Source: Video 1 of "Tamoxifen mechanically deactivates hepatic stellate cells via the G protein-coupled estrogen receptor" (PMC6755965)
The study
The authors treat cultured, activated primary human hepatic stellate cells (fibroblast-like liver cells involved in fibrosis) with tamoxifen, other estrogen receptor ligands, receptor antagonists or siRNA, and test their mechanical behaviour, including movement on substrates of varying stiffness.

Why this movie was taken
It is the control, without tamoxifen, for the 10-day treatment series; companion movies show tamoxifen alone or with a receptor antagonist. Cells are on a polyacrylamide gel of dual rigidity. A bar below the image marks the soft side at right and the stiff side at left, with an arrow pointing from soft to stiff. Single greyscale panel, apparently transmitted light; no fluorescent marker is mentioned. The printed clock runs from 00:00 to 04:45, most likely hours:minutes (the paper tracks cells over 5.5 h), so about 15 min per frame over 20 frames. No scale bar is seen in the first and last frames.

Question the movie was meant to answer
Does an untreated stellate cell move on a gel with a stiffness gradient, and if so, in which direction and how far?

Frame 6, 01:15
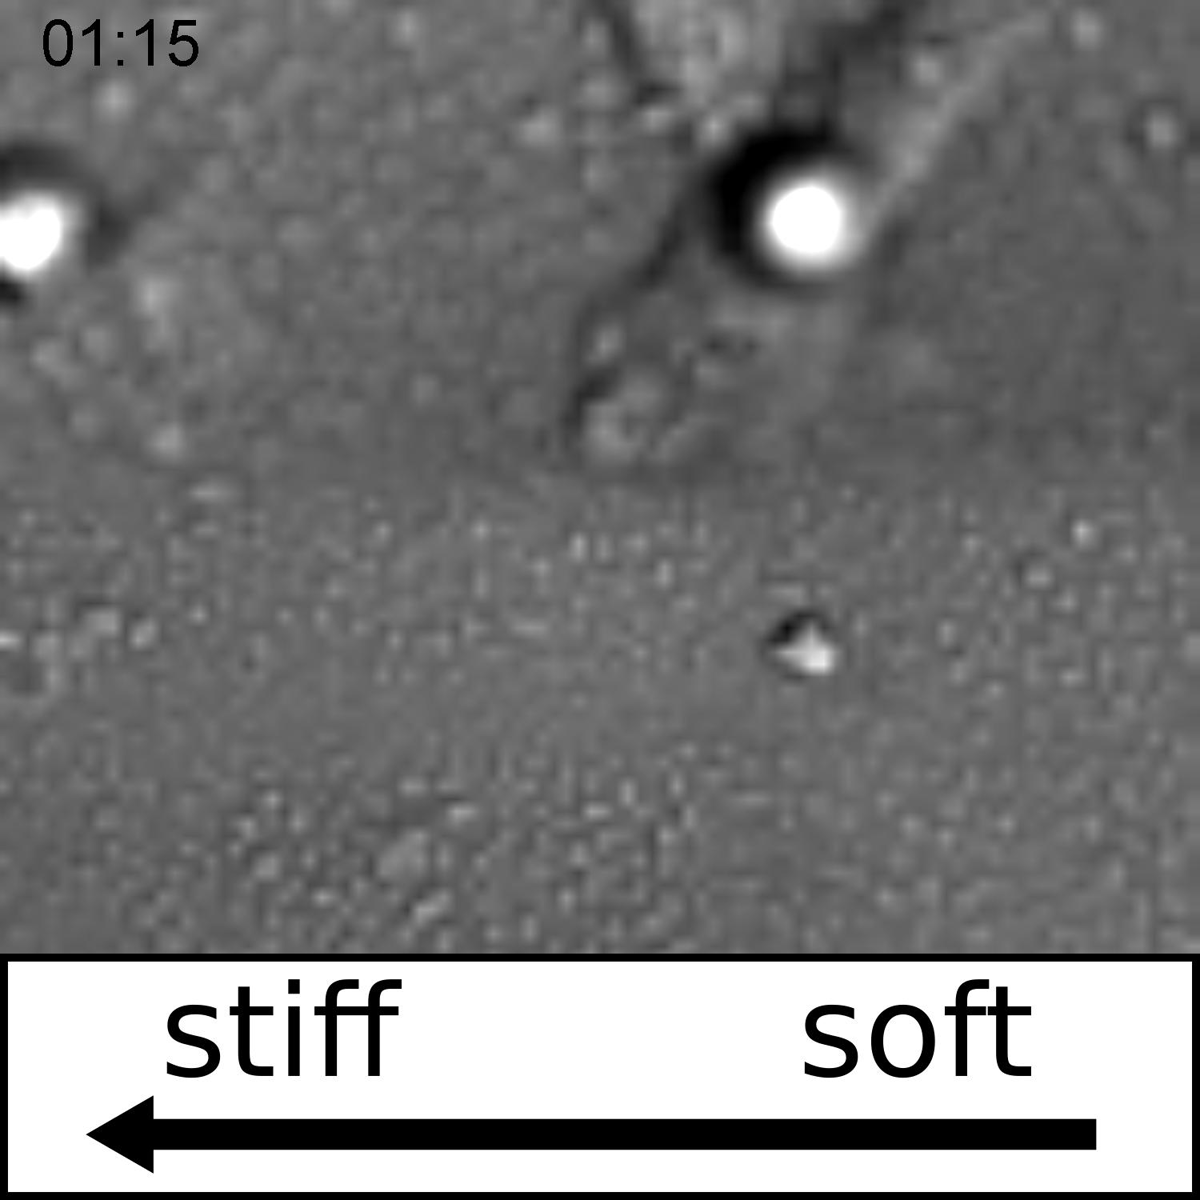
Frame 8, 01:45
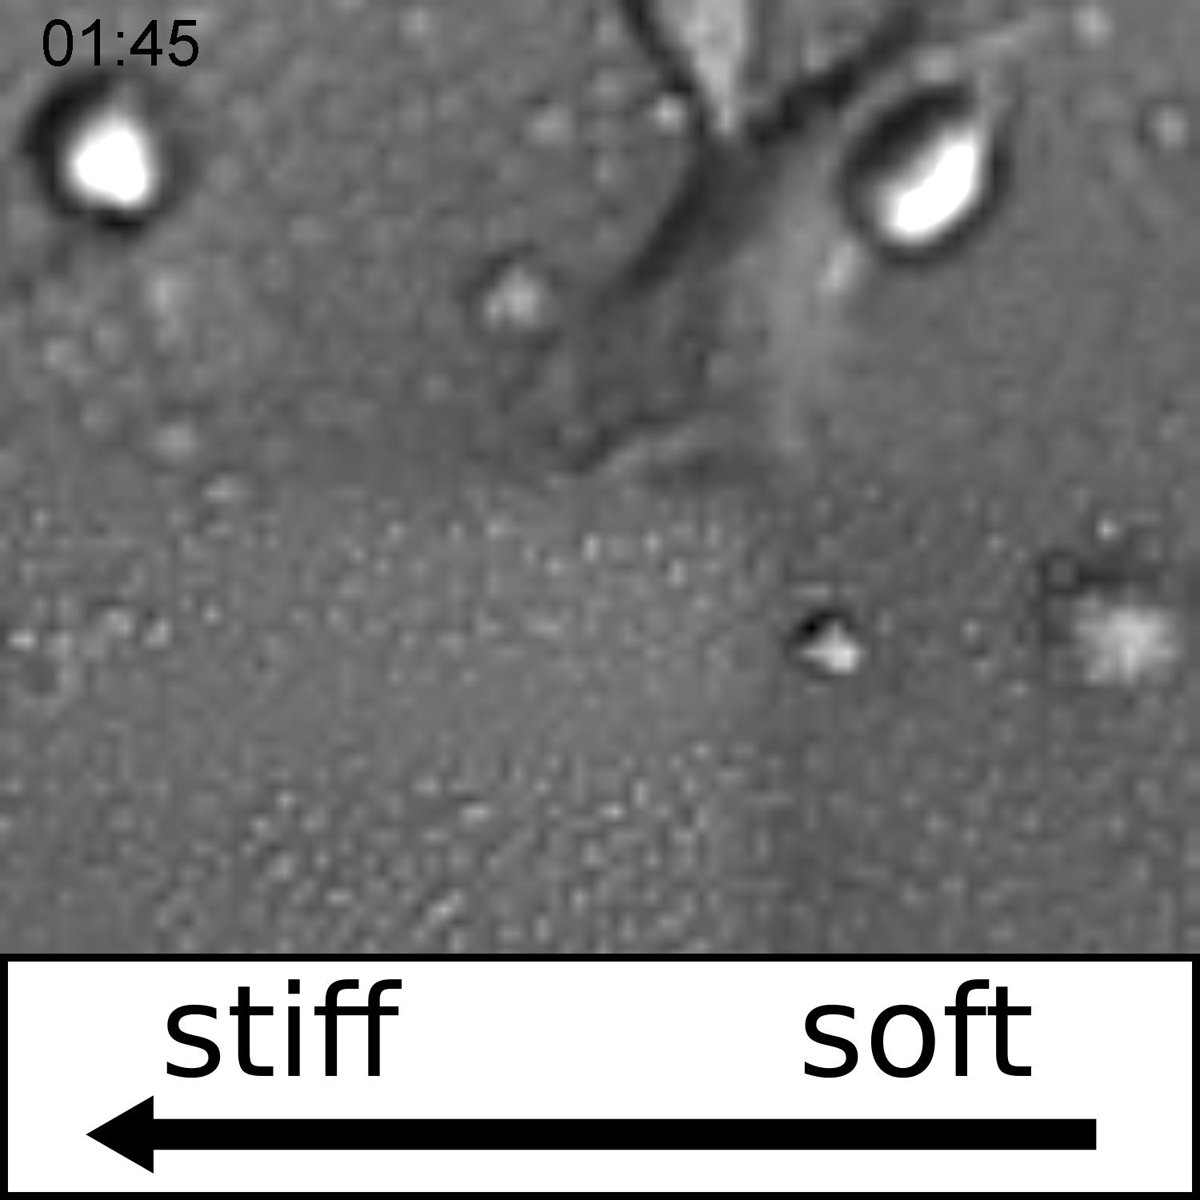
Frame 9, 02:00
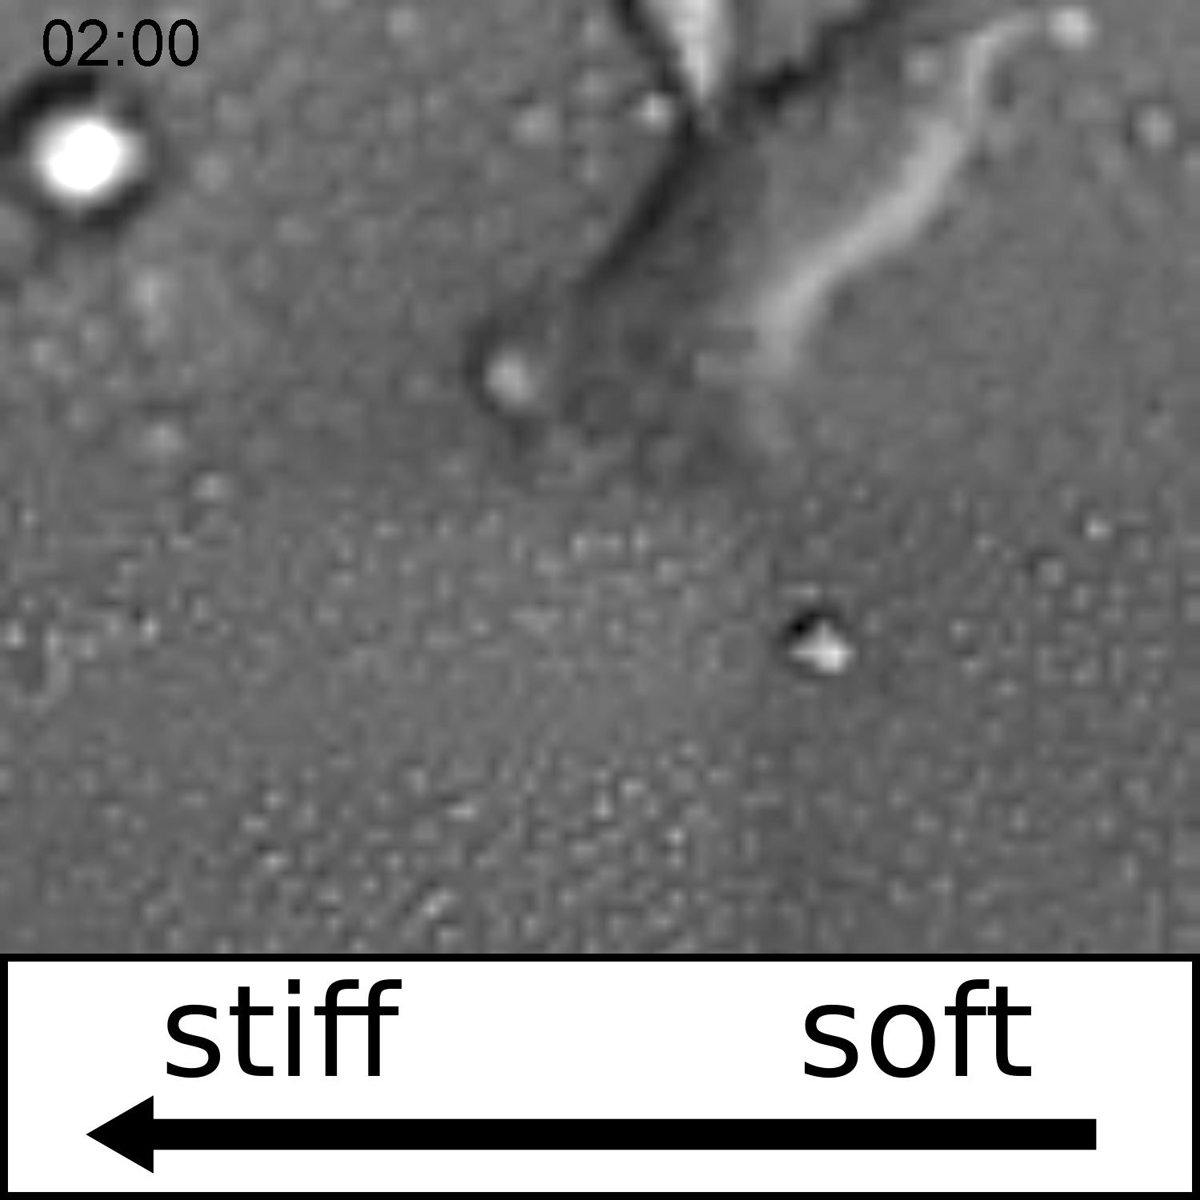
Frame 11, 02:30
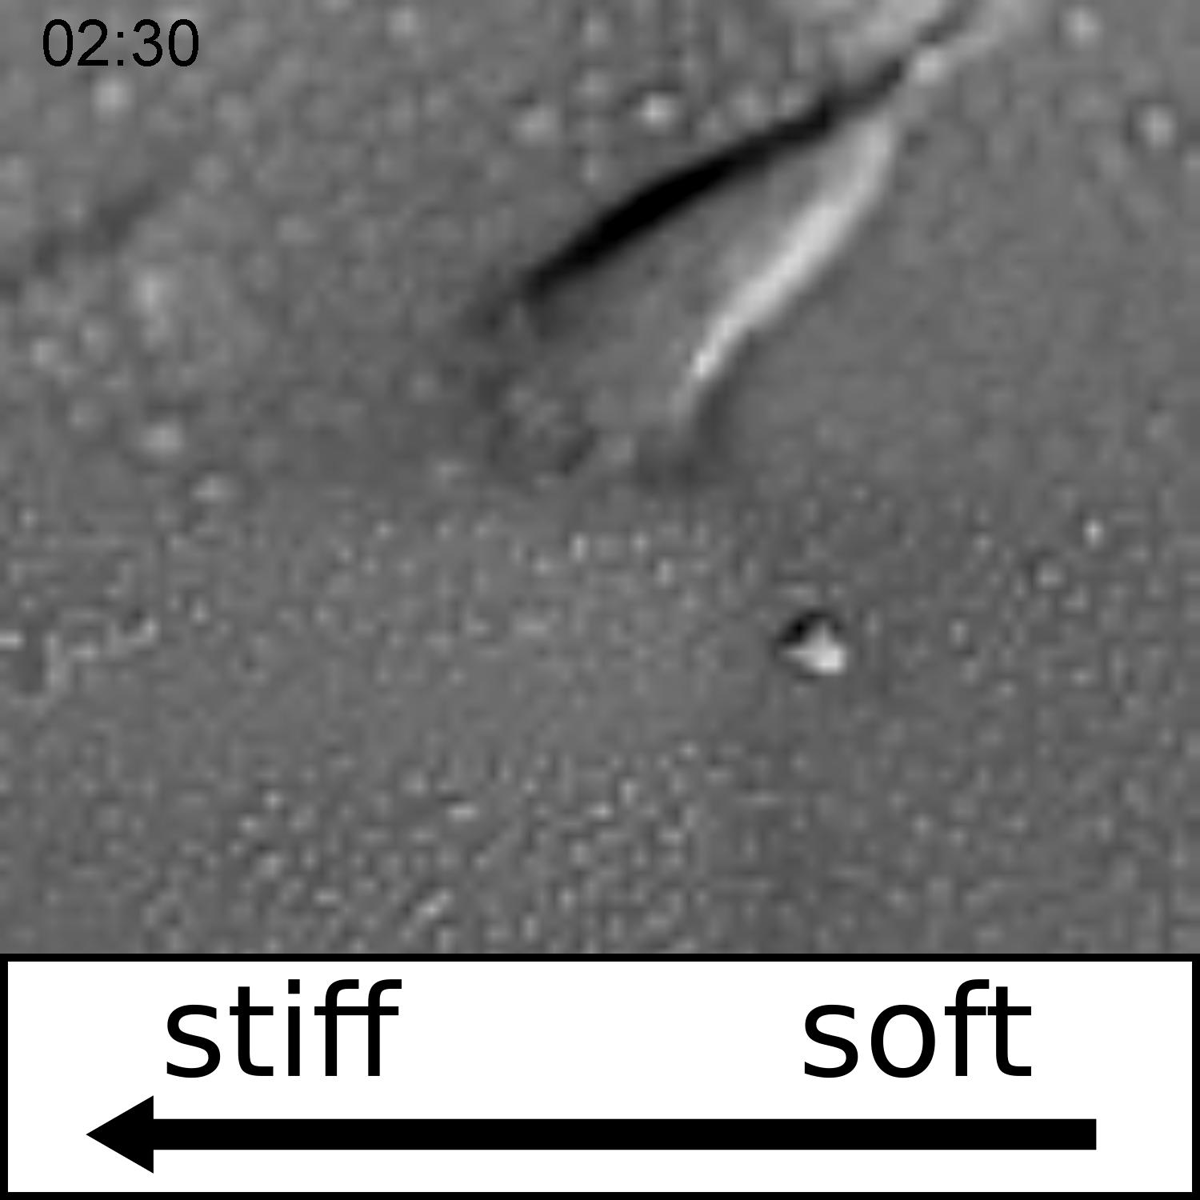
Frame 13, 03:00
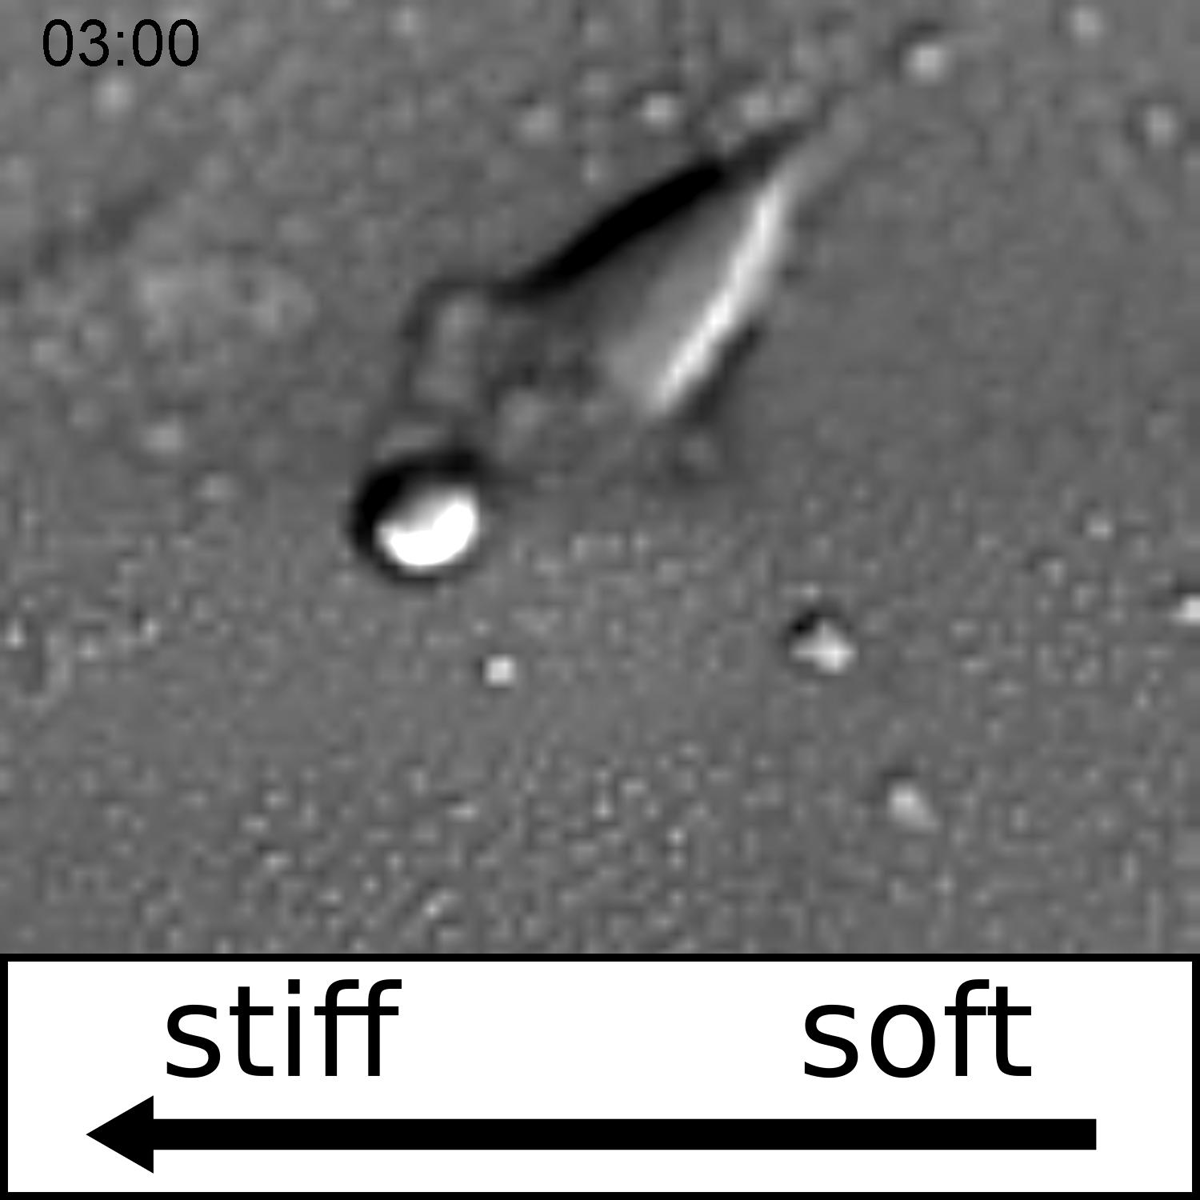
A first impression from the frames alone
Loss of the fork coincides with abrupt thickening and polarisation, before sustained front advance. Seen: the tapering process still meets the cell at 02:00 and is gone at 02:15. In that same interval both long margins become straight and much higher in contrast, and the soft-facing margin shifts stiffward while the front hardly gains. Steady rear withdrawal follows. Known: rear detachment can initiate polarity in some cells, and breaking contact can redirect others. Inference: release of a second rear arm or a neighbour may convert a stretched, stalled cell into a polarised one. Stiffness would then bias which end lets go, instead of pulling the front forward.

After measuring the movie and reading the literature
Liver cell drops a trailing arm, then contracts
A liver scar-forming cell with a forked rear lost one rear arm within 15 minutes and became compact before crawling on toward stiffer gel, but some spreading that way and part of the compaction came before the arm was lost, so the movie does not show that the loss started its polarity.

What cannot be tested comes first: no arm was cut, no force or adhesion was imaged, and frames are 15 min apart by the clock, so cause is untested. The case is one cell and one fork loss.

The cell enters from the top of the field as a thin spread triangle. From frame 5 its rear is forked: a tapering process on the stiff side and a tail toward the soft side, joined by a continuous dark margin. The fork is there at frame 9 and gone at frame 10. This is not drift or a repeated frame. In the same interval the soft-facing margin shifts stiffward by about 40 px, and the stiff-facing margin below the fork rises from 63 to over 90 grey levels.

The rest of the description is only partly right. The soft-facing margin had brightened by frame 9, was flat across the loss (65 to 67) and rose to 113 by frame 13. It was straighter only from frame 11. The rear edge above the fork did not change. The fixed bead also gained contrast. Compaction therefore began before and continued after the loss, with one step at it.

The order speaks against a trigger but not decisively. The stiff side spread from about 607 to 530 px by frame 7 with the fork attached, against noise of tens of px. The larger value at frame 9 may be a particle and is not relied on. In 3 of 3 scorable cells (Videos 1, 4, 5) stiff-side protrusion was seen before arm or tail release, two of them by eye.

Video 5 also speaks the other way. Its stiff-side limit made no net gain before the arm losses (614-615 in frames 3-4, 613 in frame 9), and its centroid held at 735-767 in frames 4-7, then moved steadily once the lower arm had gone, while a third arm stayed attached. So arm release may free a held body; one companion cell cannot settle it. Videos 2 and 3 have no arms to lose.

The source paper gives displacement, speed and tracks only (Fig. 6, Fig. S14). Retraction of the soft-facing rear during durotaxis is published in cancer cells (PMC6863396). What is left as new is one stellate cell with a forked rear. Hennig 2020, closest to the mechanism, could not be opened.

I conclude that an ordinary rear-arm release in a cell already spreading stiffward is the likeliest reading. A neighbour losing contact is not excluded, since the field is cut at the top. One-minute imaging with a membrane label, and arm cutting on uniform and graded gels, would decide.

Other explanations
1. Arm release turns a stalled cell into a polarised one and stiffness picks the end that lets go (first reader): about 0.1. For: timing, Video 5 centroid onset. Against: earlier stiff-side spreading and soft-margin brightening. No measurement addresses the stiffness part.
2. Neighbouring cell losing contact: about 0.2. For: field cut at top; bright structure at the top edge at frame 11. Against: dark margin runs continuously from process into body, frames 5-9.
3. Optical contribution: relief-type contrast depends on edge direction. With an axis of 45 degrees assumed by eye, soft margin 36-55 (frames 1-4) still rises to 82-117 (frames 11-13), so it is partial at most. The axis is not established: spheres gave -9, 20, 73, 69 degrees and the bead estimate failed.
4. A floating sphere on the cell in frames 4-8, gone by frame 9, hides the margins and is a coincident event.

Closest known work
Nearest opened: PMC6863396 (passages). Same: on 2D stiffness gradients the rear facing the soft side retracts quickly. Differs: A2780 cancer cells, rounded rear, membrane tension and caveolae; no arm loss in the passages read. Left as new: only one more cell type and a forked rear, n = 1.
PMC5948700 (opened, passages): Schwann cell processes extend and retract on gradients; not a trigger.
PMC11062138 (opened, passages): review of 1D migration citing Hennig 2020.
PMC6941913, Hennig 2020: not available, title only; adhesion stick-slip triggering symmetry breaking and directional migration, closest to the proposed mechanism.
PMC5863766 (abstract opening only): rear-driven versus front-driven initiation under repellent and attractant cues.
PMC10881163 (abstract only): fibroblasts show abrupt retraction of a narrow trailing edge.

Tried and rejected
Whole-region contrast was confounded by spheres and by the label bar in the mask; margin profiles replaced it. Bead-based shear axis failed and its corrected values were discarded. A steady pre-loss front rate was withdrawn: the frame 9 value depends on a particle and the measure has tens of px of noise. Repeated frames rejected: consecutive frames differ by 6-11 grey levels. Whole-texture phase correlation disagreed in sign convention and was used only as a sign of jitter. Video 5 segmentation varies with thin arms dropping in and out, so its limits and centroid are approximate.

